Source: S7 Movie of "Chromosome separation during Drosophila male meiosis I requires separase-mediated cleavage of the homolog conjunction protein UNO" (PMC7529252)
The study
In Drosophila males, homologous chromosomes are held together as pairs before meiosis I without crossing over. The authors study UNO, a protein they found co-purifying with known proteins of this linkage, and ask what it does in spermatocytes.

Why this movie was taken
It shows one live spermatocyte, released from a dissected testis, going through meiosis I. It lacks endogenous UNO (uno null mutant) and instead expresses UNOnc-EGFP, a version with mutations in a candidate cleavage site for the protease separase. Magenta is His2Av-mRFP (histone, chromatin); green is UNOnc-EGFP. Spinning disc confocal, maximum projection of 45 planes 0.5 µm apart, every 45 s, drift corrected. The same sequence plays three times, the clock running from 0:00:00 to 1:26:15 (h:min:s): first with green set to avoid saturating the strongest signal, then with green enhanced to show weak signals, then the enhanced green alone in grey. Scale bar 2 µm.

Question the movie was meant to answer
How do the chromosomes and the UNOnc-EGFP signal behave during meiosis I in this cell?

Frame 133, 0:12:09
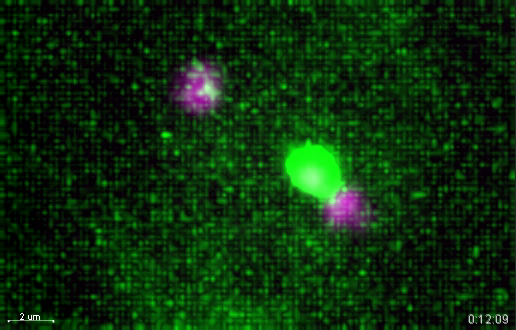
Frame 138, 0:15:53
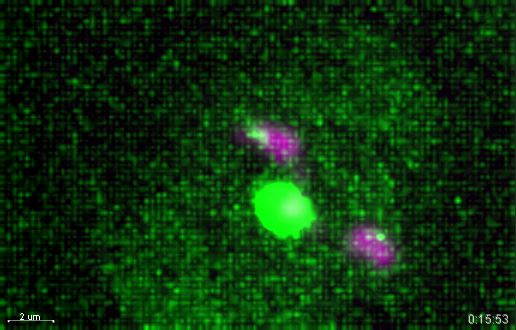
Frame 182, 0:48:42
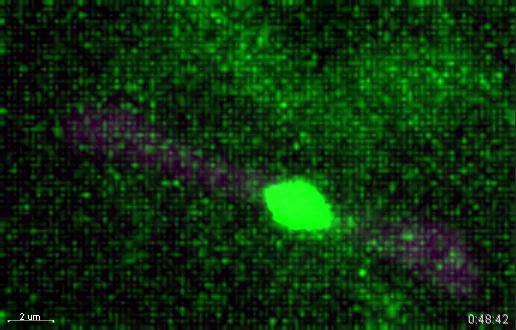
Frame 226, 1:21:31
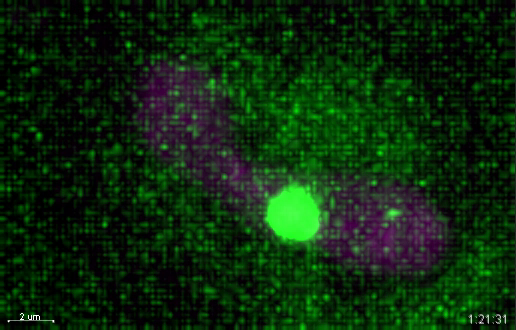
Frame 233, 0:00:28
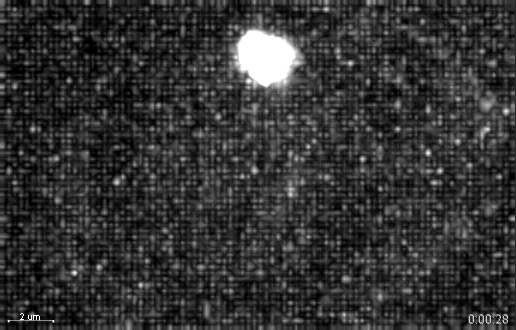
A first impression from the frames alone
Small UNOnc foci travel with only one daughter set and persist for most of the post-anaphase period. Frames: two small foci in one set keep their order while moving outward between 33 and about 50 min. One is then followed inward to about 84 min. The opposite set has no lasting counterpart, although specks lie near its outer end at 0:46. Inference: uncleaved UNOnc may stay with one homolog, or a small bivalent, perhaps the fourth, may have gone unseparated to one pole. An autofluorescent body trapped in the nucleus remains possible.

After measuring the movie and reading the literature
Uncut linker spots stay in one daughter lobe
After a failed meiotic division with a linker protein mutated so that the separating enzyme should not cut it, faint spots of that protein remain for about 50 minutes in one of the two chromatin lobes, a persistence the authors already report and show for a companion cell.

In males of this fly, UNO helps to hold homologous chromosomes together until separase cuts it. This cell makes only UNO mutated at the cut site, and its chromosomes form a bridge. The first reader noticed small green foci in one half and none lasting in the other.

What could not be tested comes first: there is no EGFP-free cell, no chromosome marker and no depth. A spike-in test also shows that faint foci in the left lobe would be missed. The claim is therefore that bright foci are confined to one lobe.

That holds in S7. A spot-path measure over 33-86 min gives 6.35 on the right, 3.90 on the left and 3.84 +/- 0.29 in cytoplasm. Real frame order clearly beats shuffled order over the whole period, though not within 33-50 or 50-65 min alone, and the left path also beats its shuffles. Two foci are seen together in 12 of 24 frames to 50 min; one is then followed inward to the end, but it cannot be matched to a particular early focus.

It repeats in 2 of 2 other usable movies. In S8, same genotype, 63% of frames have bright spots in the lobe with the XY dot and 2% in the other, and foci on chromatin can be followed through anaphase. In S9, where normal UNO is also present, a focus stays beside one daughter set. In the one cleavable-UNO control, S3, foci are strong before anaphase and the late sets fall close to cytoplasm.

The plain explanation is that these are autosomal linkage sites that were not dissolved. The paper reports that chromosomal UNOnc signals remain through interkinesis, and Fig 7C marks autosomal dots then, visibly in one lobe; that panel looks like the S8 cell, so it is not an additional case. One-sidedness follows by inference: an undivided site can be in only one place. An earlier study of separase depletion found linkage-protein spots on the bridge, or in one of two daughter nuclei.

What the paper does not state, in the parts I read, is how foci are shared between lobes or which chromosome they mark in this genotype. The fourth-chromosome idea is open: chr 4 is nearly invisible by histone and the authors label a chr 4 dot in uno+ cells, but 0 of 3 cells here has a marker. Three cells of two genotypes cannot show a bias. The finding is real but ordinary, and essentially published.

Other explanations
1. Whole chr 4 bivalent carried unseparated to one pole (about 25% for one S7 focus; a sub-case of the best explanation). Direct evidence 0 of 3 cells, since no cell has a chr 4 marker. For: the authors label a chr 4 UNOnc dot in Fig 7E and say chr 4 is nearly invisible by histone; in S9 a focus bordering the left set stays there, z 21-34 over sampled frames 326-346, right side 4.5-9.3. Against: in S9 the sides do not differ at frame 321 (8.3 vs 8.9), two spots appear at 310-311, earlier values are contaminated by the XY dot, and the genotype differs.
2. UNOnc left on one homolog after the link tore (about 15%). For: stretching and weakening of large-autosome dots in uno+ cells. Against: S7 keeps a massive bridge and the paper reports failed separation in this genotype.
3. Foci in both lobes, left ones fainter or deeper (about 20%). For: spike-in limit, dim early left histone. Against: similar histone later, left still at background.
4. Autofluorescent body (about 5%). For: no EGFP-free control. Against: foci on chromatin before anaphase, repeat in S8, near absence in S3.
5. Noise or compression (under 3%). Against: a check and whole-period shuffle, a check.

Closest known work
Nearest is the source itself, PMC7529252 (opened, passages plus 12,000 characters, figures): same persistence of autosomal UNOnc dots; what is left is only that bright foci are confined to one lobe in S7 and S8, which Fig 7C already shows without comment.
PMC4847790 (opened, passages): after separase (THR) depletion MNM/SNM spots persist in telophase I (n = 209), on the bridge in 94% of bridge cells and in one of the two daughter nuclei in bridge-free cells. Same logic; differs in protein, perturbation and spot (the passages do not single out weak autosomal spots).
PMC9767379 (opened, passages and 12,000 characters): UNO-TEV-EGFP lacking the separase site persists with bridges, as UNOnc; no lobe count in what I read.
PMC9612826 (opened, passages): weak autosomal dots; chr 4 separation in tef mutants.
PMC7529219 (opened, passages): faint autosomal foci of variable number.

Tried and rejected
Repeats 2 and 3 as independent confirmation: rejected, same images.
Counting spots per area: too weak (1.9, 1.1, 0.9 per 10,000 px).
Shuffle test on single periods: not decisive at 33-50 and 50-65 min; on S8 also weak, and it stopped with an error on the other side; replaced by fixed windows per lobe.
S3 cytoplasm and positive control failed first (error), then run.
'No foci in the left lobe': narrowed to 'no equally bright foci' after the spike-in.
Following each S7 focus separately through 48-51 min: not possible.
S6 (separase depletion) not opened: its caption mentions no enhanced green repeat.

